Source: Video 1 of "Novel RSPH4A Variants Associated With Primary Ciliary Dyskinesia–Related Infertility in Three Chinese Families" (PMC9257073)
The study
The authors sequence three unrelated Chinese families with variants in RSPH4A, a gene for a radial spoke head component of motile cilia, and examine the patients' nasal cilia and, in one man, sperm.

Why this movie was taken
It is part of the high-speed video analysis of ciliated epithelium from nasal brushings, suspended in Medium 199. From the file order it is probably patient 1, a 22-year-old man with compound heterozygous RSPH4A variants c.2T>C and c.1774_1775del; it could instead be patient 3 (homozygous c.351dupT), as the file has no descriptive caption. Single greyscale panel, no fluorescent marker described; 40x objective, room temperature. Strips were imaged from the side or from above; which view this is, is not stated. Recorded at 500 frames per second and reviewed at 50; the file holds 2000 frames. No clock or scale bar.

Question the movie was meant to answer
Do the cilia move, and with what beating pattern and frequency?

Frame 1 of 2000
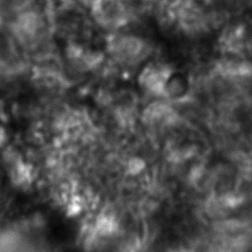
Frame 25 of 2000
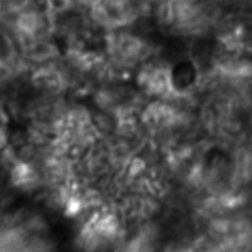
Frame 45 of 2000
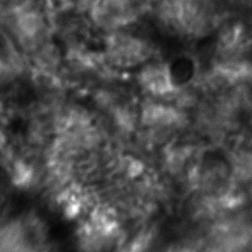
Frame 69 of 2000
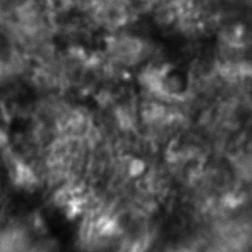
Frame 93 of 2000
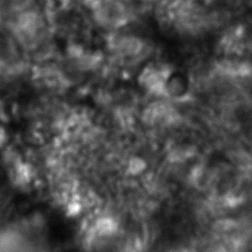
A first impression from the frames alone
The sphere's path changes from loop to line to slanted loop, as if driven by two ciliary groups with slightly different rates. The sphere's kymograph trace changes shape slowly. It is skewed and sawtooth-like for about the first 300 frames, nearly symmetric V-shaped from about 400 to 1250, and flat-bottomed from about 1350 to the end. The notes describe the matching paths as loop, near-straight and slanted loop. Over the same span the lower-edge cilia slip roughly half to one beat behind the main apex, and the lag across the gap wanders. Two periodic pushes from different directions at slightly different rates would trace a slowly evolving Lissajous figure that passes through a straight line as their phase difference changes. In that case the sphere would be summing the flows of poorly locked cells, and its changing path would report their slipping phase without any change in its tether. The link is inference. A relaxing mucus tether or settling sphere remains a simple alternative.

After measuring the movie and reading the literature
A beating sphere slowly turns its stroke direction
In one movie, one dark sphere shaken by airway cilia turned the direction of its back-and-forth stroke by about 40 degrees over 21 measured beats, but the slipping rhythms of the neighbouring groups of cilia named by the first reader did not predict the turn, and its cause is unknown.

What cannot be said comes first: why the sphere's stroke turns was not tested, and there is one sphere, one movie and 21 complete beats, with no matched sphere in the two other movies.

Nasal cilia from a patient lacking the radial spoke head protein RSPH4A shake a dark sphere beside a bright cell. The first reader saw its path go from loop to line to slanted loop, and proposed that it sums two groups of cilia drifting out of step.

The path does change. Sideways half-stroke falls from 3.6 to about 0.1 pixels, then grows to 4.4, while the vertical half-stroke declines only from about 8 to 5; half-rim tracking agrees. But the path is thin in every beat, and what changes mainly is its direction: 64, 93, 52, then 61 degrees. The striking kymograph shapes come mostly from a fixed column at the sphere's rim. Three small recording jumps do not match the changes.

Slipping between cells is real: 113 of 311 tiles away from the sphere end at least half a beat from its phase, and the patch across the gap gains nearly two beats. It is not a disease sign here; the healthy control has 17% of tiles within 5% of the median rate, this movie 81%.

The proposed link fails for the groups named. One added rhythm explains 53% of the sideways modulation, the gap and lower-edge groups 4-15%, the apex under half. Near the sphere, 13 of 26 tiles beat the time-reversed control, which is chance. The method recovers a simulated driver. Against this reading, remote tiles fit real data better than reversed (median 0.40 against 0.22), overall 181 of 311; neighbouring tiles are not independent.

In 18 of 21 beats the sideways motion keeps step with the vertical, and a line-type modulation of equal complexity fits better (0.86 against 0.53). That suits one local rhythm driving a loosely held sphere whose allowed direction shifts and returns, and local tissue mostly shares its rate (10 of 16 nearest tiles). It equally suits several groups slipping symmetrically. A plain smooth drift does no better than one added rhythm (0.54). Tether, contact, depth and beat direction are inferred, not seen.

The source text and all four figures examined do not describe the sphere. The nearest paper opened shows a bead's path becoming linear when trapped (PMC6197291); frequency patches are known (PMC9940908). What remains new is one uncontrolled example of a turning stroke.

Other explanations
1. Two slipping groups tracing an evolving Lissajous figure (first reader), about 12%. FOR: slip is real; of 311 tiles at least 28 px from the sphere, 113 end at least 180 deg from its phase. The gap patch gains 1.64-1.95 beats over 432 images, the apex tile gains 151 deg, the lower-edge tile loses 268 deg. Measured-phase fits beat time-reversed sphere data in 181 of 311 tiles, and beyond 110 px the median R2 is 0.40 against 0.22 reversed; this leans for the idea, but tiles are not independent and these are the remote ones. AGAINST: the named nearest groups fit poorly: gap 0.04-0.12, lower edge 0.06-0.15, apex 0.38-0.47. At 30-50 px only 13 of 26 tiles beat the reversed control, median 0.27 against 0.31. Best free single difference frequency 0.53, joint x-y fit 0.59. Loop area: best tile 0.71 against 0.66 reversed, gap tile 0.00; axis angle 0.95 against 0.96 reversed. Positive control: spheres simulated from the gap or lower-edge tile were recovered at R2 0.98-0.99, correct tile first.

2. Three or more groups, or groups slipping symmetrically: about 23%. The R2 0.86 symmetric model (period 407 images, about one cycle in the movie) fits this as well as it fits a turning axis. Cannot be separated with 21 beats.

3. Rotation of the local beat direction: a member of the best class, about 15% of the total. Not measured.

4. Tracking, display or splice artefact: about 5% for the turn itself; the kymograph shapes are largely a fixed-column effect.

About 5% is left for causes not listed.

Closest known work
Nearest: PMC6197291 (opened, passages): a bead on a single tracheal cilium, tracked in 3D; trapping it changes its asymmetric path to a linear oscillation. Same: path geometry depends on restraint. Differs: isolated axoneme, laser trap; no slow turning of the axis in the passages read. Left as new: one captive sphere near human nasal cilia whose stroke axis turns and mostly returns.
PMC9940908 (opened, passages): ciliated zebrafish nose has stable local frequency patches without global synchrony. Same: patchy rates. Differs: no particle reporter in passages read.
PMC5510807 (opened, passages): micro-beads near nasal ciliated edges, straight trajectories only. Differs: net transport.
PMC3973360 (opened, passages): phase slips between two Chlamydomonas flagella. Differs: no cargo path.
PMC11870595 (opened, passages): uncoordinated neighbouring ependymal cells and varied microflows. Differs: brain, no captive sphere.
PMC11011699 (opened, passages): rotational pattern in RSPH4A disease; regions with mucus or debris excluded.
A search for Lissajous-like orbits near cilia gave no match by title or opening.

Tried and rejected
Feature-tracking run with a sign error discarded; a check replaces it and recovered a synthetic 1.5/2.0 px motion. Its inclusion tracks (second dark sphere included) show wandering apparent axes with different timings, contaminated by changing intensity patterns. A syntax error was rerun as a check. Net phase values and within-45 / over-180 counts printed in checks carried a constant -151 deg offset; a check gives corrected values (my earlier 302 and -116 deg for apex and lower edge were wrong; correct 151 and -268). The regressions are insensitive to that offset. Splices as cause of the axis change: rejected. Modulation of vertical stroke by gap-group slip: partial R2 0.02-0.08, below the tile median 0.23. For in-phase x, apex partial R2 is 0.74 but the all-tile median is 0.69 and reversed 0.64, so it is not specific. Ring in Video2 changes appearance too much to be a matched sphere (seen, not tracked). Hertz not assigned: one image per 1/500 s would give about 22 Hz, about twice any rate in the paper.

